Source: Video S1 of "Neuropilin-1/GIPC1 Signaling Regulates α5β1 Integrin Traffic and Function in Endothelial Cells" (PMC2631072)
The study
The authors use RNA interference, rescue constructs, biochemistry and live imaging in cultured cells to study how Nrp1, a transmembrane coreceptor, relates to α5β1 integrin, the main fibronectin receptor.

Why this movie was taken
To follow one pool of integrin in a living cell. A mouse NIH 3T3 fibroblast was cotransfected with α5 integrin tagged with photoactivatable GFP (green, fluorescent only after activation) and mouse Nrp1 tagged with Cherry (red). Activating 405-nm light was given in TIRF, so only integrin at or near the basal cell surface was switched on; the cell was then filmed by time-lapse epifluorescence with both colours recorded simultaneously. The authors call the elongated structures fibrillar adhesions. Single panel, merged channels; yellow means overlap. The printed clock runs from 0 to 114 s over 115 frames, about 1 s apart. No scale bar is visible in the frames supplied.

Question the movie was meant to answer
Where is the photoactivated integrin over time, and how does its distribution compare with that of Nrp1?

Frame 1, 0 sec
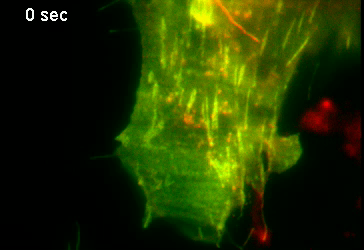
This fibroblast grips fibronectin through α5β1 integrin, which links the matrix outside to actin inside. From other work, fibrillar adhesions form as actomyosin tension draws ligand-bound α5β1 inward from peripheral adhesions, organising fibronectin into fibrils (PMC11126613). Integrin is also endocytosed and recycled, so an adhesion can keep its shape while its molecules exchange. Nrp1, a coreceptor with a short cytoplasmic tail, could act at the adhesion, during trafficking, or both.

Photoactivation makes this a pulse-chase: only α5 at or near the basal surface was switched on, so marked integrin later seen in mobile vesicles would probably have been internalised from there, unless the imaging light itself activates more α5. Nrp1-Cherry reports its whole tagged pool.

At the start, the marked α5 is concentrated in elongated, roughly parallel streaks under the cell body, with a weaker diffuse pool extending into the broad lamella, probably unclustered membrane integrin. The Nrp1 channel shows the same streaks, in a nearly fixed proportion to α5 across the cell. The two proteins may therefore share adhesions, but spillover of the bright α5 signal would look the same. Nrp1 also dominates small puncta beside and between streaks, where α5 is relatively weak, so these hold Nrp1 in its own right; they may be endosomes or other carriers not yet loaded with marked integrin. One frame cannot show whether anything is being internalised, and epifluorescence does not separate surface from shallow cytoplasm.

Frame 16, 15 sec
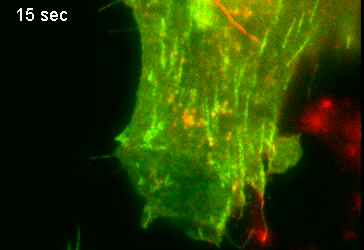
The fibroblast's Nrp1-positive cluster is the first compartment to become richer in marked α5. Within the α5 channel itself, its contrast over the surrounding cell roughly triples by 15 s, while its place does not change, so the shift is not just Cherry bleaching. This would fit surface integrin entering Nrp1-positive endosomes, although no carrier can be followed from a streak into it. The gain is relative, because the whole marked pool is bleaching strongly.

Adhesions stay in place and mostly keep their share of the remaining α5: streaks under the cell centre barely lose contrast, and the left-flank adhesion gains relative to the cell. The clear loser is the bright patch near the lamella. What does fade along the streaks is the Nrp1 signal, to about half its starting contrast, while Nrp1 puncta remain distinct. Nrp1 leaving adhesions could do this, but so could early α5 spillover disappearing as GFP bleaches.

Diffuse α5 in the lamella also falls relative to the cell body, and its early transverse bands fade. If those bands were an uneven activation pattern, lateral diffusion of unclustered integrin probably blurred them.

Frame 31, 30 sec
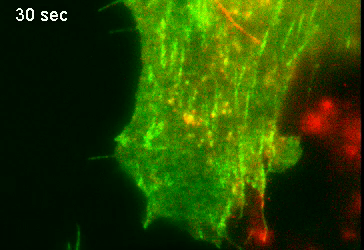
The fibroblast now carries relatively more of its marked α5 in Nrp1-positive puncta, as expected if integrin from the basal surface is entering endosomes. The central Nrp1 cluster rises further, to about 1.6 times its surroundings in α5, and the spot to its lower right also gains. Bleaching is severe in both labels: the cell's Cherry falls to about a third of its starting level relative to Cherry-bright material outside, if that material is stable. Because the rise is seen in α5 alone, Cherry loss does not explain it. Slow activation of α5 already inside by the imaging light could, however: in confocal recordings of other cells carrying both tags, α5 signal rises in Nrp1 puncta far from the activated spot.

One central streak becomes a beaded row of spots, with Nrp1 at its tip. These could be vesicles budding from the adhesion, or vesicles already nearby that its thinning exposes; no spot can be traced leaving it. The left-flank adhesion cluster and several long streaks keep their α5 and position, suggesting more stably bound integrin, while the Nrp1 signal along streaks continues to fade.

In the lamella, the dim zone gradually fills and its borders soften. Unclustered integrin diffusing laterally in the membrane would even it out this way, although rising noise may contribute.

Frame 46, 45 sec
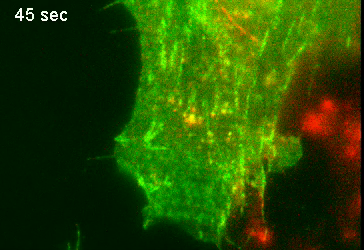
The fibroblast's Nrp1-positive compartments behave more like a local, slowly rearranging set than like carriers in transit. The central cluster changes outline within a few seconds: its arm shortens and small Nrp1-rich puncta become distinct just above it, while its core stays dual-positive. Vesicles docking, separating or shifting in depth could all do this, and I cannot see fusion or a carrier arriving from a streak.

The dual-positive spots below and beside it barely move. Endosomes held in dense cortical actin could stay this still, but so could adhesion remnants, so co-labelling alone does not show that their integrin is internal. The cluster's relative α5 gain is now small, so loading has probably slowed or is being masked by bleaching.

The left-flank adhesion keeps its α5, and the short transverse streak at its base stands out more clearly, consistent with retained or newly clustered integrin there. The lamella continues to even out, supporting lateral mixing of unclustered α5.

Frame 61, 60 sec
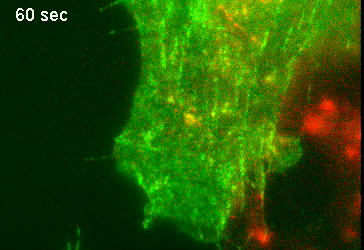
The fibroblast's dual-positive compartments stay anchored while their signal fluctuates. The right-hand spot below the cluster is brightest in α5 around 52 s, then loses about half its contrast by 56–60 s without moving or vanishing. The spots directly below the cluster, which sit at the tip of a central streak, dip briefly at 60 s but show no sustained loss. The row to the cluster's upper right and the puncta to its upper left also remain. A docked endosome shifting slightly in depth could produce the right-hand spot's change in both proteins; an adhesion remnant releasing some integrin could also fade like this.

The central cluster lengthens sideways, then becomes more compact, while Nrp1-rich material with little α5 stays just above its core. Not every Nrp1 compartment is therefore equally loaded with marked integrin. The core shows no clear further α5 gain, and no carrier can be followed into or out of it.

The left-flank adhesion loses some of its α5 relative to the cell, but its two oblique arms and transverse streak are still distinct at 60 s, so its integrin remains clustered. Streaks under the cell centre lose α5 contrast over this interval while those of the upper left keep theirs, so adhesion loss is selective at most.

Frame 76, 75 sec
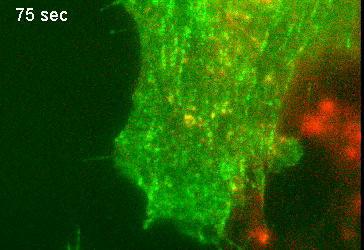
The fibroblast holds its small dual-positive spots below and beside the central Nrp1 cluster in the same places throughout this interval. The right-hand one is clear in α5 at 68 s and still present at 75 s, and the lower ones keep a steady contrast. Structures held in one place and varying modestly in brightness fit anchored compartments better than ones that disperse. Docked endosomes or integrin-rich adhesion remnants both remain possible; the lower spots lie along the end of a central streak, which favours a link to that adhesion.

The central cluster loosens over several seconds, extending Nrp1-rich material to its right, and its α5 contrast dips around 68 s. By 75 s a compact core still carries both proteins, with small puncta distinct beside it. That looks like several closely packed vesicles rearranging, possibly tethered together. In other cells, myosin VI tethers early endosomes to cortical actin (PMC5469940), but nothing here reports that motor. I see no carrier leave the area.

The left-flank adhesion keeps its transverse streak, which breaks into spots, and its arms become beaded, consistent with integrin clustering becoming patchy, though noise exaggerates the beading. Long streaks under the cell body largely keep their positions, so the adhesion framework still persists alongside the Nrp1-positive compartments.

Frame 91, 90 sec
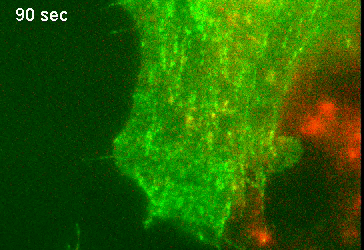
The fibroblast keeps its Nrp1-positive compartments and adhesions in place, with only local rearrangement. The central dual-positive cluster spreads and softens by about 80 s, stays loose, then narrows by 90 s as the small Nrp1-rich puncta to its right become hard to distinguish. Closely packed vesicles shifting or changing depth would explain this. I see no carrier leave and no clear α5 gain beyond its earlier level, so any continuing traffic is too small, or too balanced, to detect here.

The dual-positive structure below and right of the cluster appears as a short line parallel to the long adhesions at 82 s, then as a shorter patch. That alignment favours an adhesion remnant over a docked endosome, although vesicles lined up beside an adhesion could look similar.

The left-flank adhesion remains in the same place, and its transverse streak is again distinct around 85 s and still detectable at 90 s, so its earlier beading did not progress to disassembly. Long streaks also persist, meaning that some marked integrin remains in adhesions, or has rebound there, after 90 s.

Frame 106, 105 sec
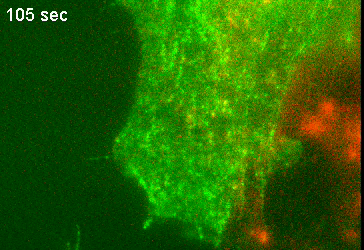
The fibroblast's left-flank adhesion now loses one of its parts: the transverse streak at its base, still detectable at 93 s, falls to about half its contrast by 98–100 s and is no longer a continuous line. Its oblique arms keep their contrast, so integrin is lost or dispersed from one element while its neighbour stays clustered. Several long streaks under the cell body also remain, although noise blurs them.

The Nrp1-positive compartments again rearrange only locally, and nothing in this interval shows marked α5 being exported from them. Around 98 s the central cluster broadens to its right, where puncta had become hard to distinguish at 90 s. It then becomes noticeably fainter in α5 by 105 s. Packed vesicles shifting in depth would fit this better than carriers leaving and arriving. The row to its upper right stays put and looks somewhat richer in α5 at 105 s, but a difference seen so briefly does not establish new delivery.

The dual-positive patch below and right of the cluster stays in place with no sustained loss, so it remains anchored, as either an adhesion remnant or a docked vesicle. The cell edge barely moves, so this exchange is occurring without visible retraction.

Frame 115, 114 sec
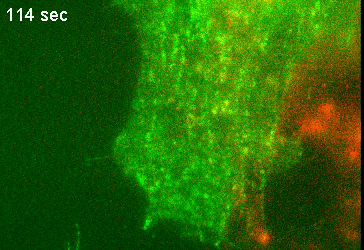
The fibroblast ends the recording with marked α5 in two lasting places: adhesions under the cell body and Nrp1-positive compartments near the cell centre. The row to the upper right of the central cluster stays in place and carries both proteins to 114 s, although one of its spots fades. Retained integrin, or uptake balanced by recycling, would explain this; I see no carrier delivering it.

The central cluster spreads to its right again by 108 s, is loose and almost ring-like at 111 s, then is faint at 114 s, with its α5 contrast below half of what it was near 98 s. Packed vesicles shifting in depth would fit, but some loss of integrin from this site cannot be excluded. The left-flank adhesion keeps its oblique arms with little change, while its transverse streak sinks close to the noise by 112 s. The upper-left streaks also still hold α5. Bright α5 specks in the lamella change too quickly to follow.

Overall, the movie supports early α5 enrichment in Nrp1-positive compartments alongside persistent adhesions, but does not directly show endocytosis or Nrp1 driving it.

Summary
The fibroblast holds fibronectin through α5β1 integrin, which in other work also cycles through endosomes while adhesions keep their shape. Here, basal α5 was marked at the start. At 0 s it lies mainly in elongated adhesions, with a diffuse lamellar pool; the Nrp1 channel shows the same streaks, but several Nrp1-rich puncta between them carry relatively little α5. By 30 s the bright patch near the lamella fades, while the central Nrp1 cluster rises about fivefold in α5 contrast (0.12 to 0.63 over its surroundings) as the whole marked pool bleaches. This fits uptake from the surface into endosomes, though no carrier was traced. The Nrp1 signal along adhesions fades early, while Nrp1 puncta persist. The lamellar pool becomes more even, probably by lateral diffusion. From 30 s the cluster's gain stops: it loosens and compacts, and small dual-positive spots stay in place with fluctuating brightness. Central streaks lose α5 contrast gradually from about 45 s, while upper-left streaks and the left-flank arms persist to 114 s; the flank's transverse streak is lost only after about 93 s. The cell outline barely changes, so integrin redistributes without obvious retraction.

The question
The movie answers this partly. Marked α5 begins in adhesions and diffuse membrane, then becomes relatively enriched in Nrp1-positive puncta near the cell centre (rising from 0 to 30 s, then steady to about 60 s). Adhesions also retain α5 to the end, so redistribution is incomplete. The two proteins probably share vesicles, but not all: Nrp1-rich material just above the cluster stays poor in α5, and the lamella is α5-rich with little Nrp1. Sharing of adhesions is less certain, because the early Nrp1 streaks are nearly proportional to α5 and could include spillover. The frames do not prove that the puncta are internal, show integrin leaving a particular adhesion, or show binding. Nor do they exclude slow activation of internal α5 by the imaging light: in confocal recordings of other cells, α5 rises in Nrp1 puncta far from the activated spot. Without a cell lacking Nrp1, they cannot test whether Nrp1 drives traffic.

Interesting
1. Adhesions lose α5 unequally: central streaks lose contrast between 45 and 90 s while upper-left streaks keep theirs, and one flank adhesion loses its transverse streak but not its arms. Integrin binding lifetime, tension or local endocytosis may differ. Moderate confidence, limited by bleaching and focus. Test with single-adhesion photoactivation, a bleaching control, and myosin or dynamin inhibition.

2. Dual-positive puncta stay near adhesions throughout, some at the tip of a streak. They may be tethered endosomes serving local uptake and recycling, or adhesion remnants. Confidence is moderate that they are anchored, low on identity. Test with Rab5 and paxillin markers, alternating TIRF and epifluorescence, surface-quenching of an extracellular pH-sensitive α5 tag, and a recording without the activating pulse.

3. A thin, straight Nrp1-rich line near the top of the field, poor in marked α5, keeps its position and fades until only a short segment remains at 75–90 s. It could be an endosomal tubule, or a process lying on the cell whose integrin was out of reach of TIRF activation. Low confidence. Test with confocal z-stacks, surface Nrp1 antibody labelling, and whole-cell activation.

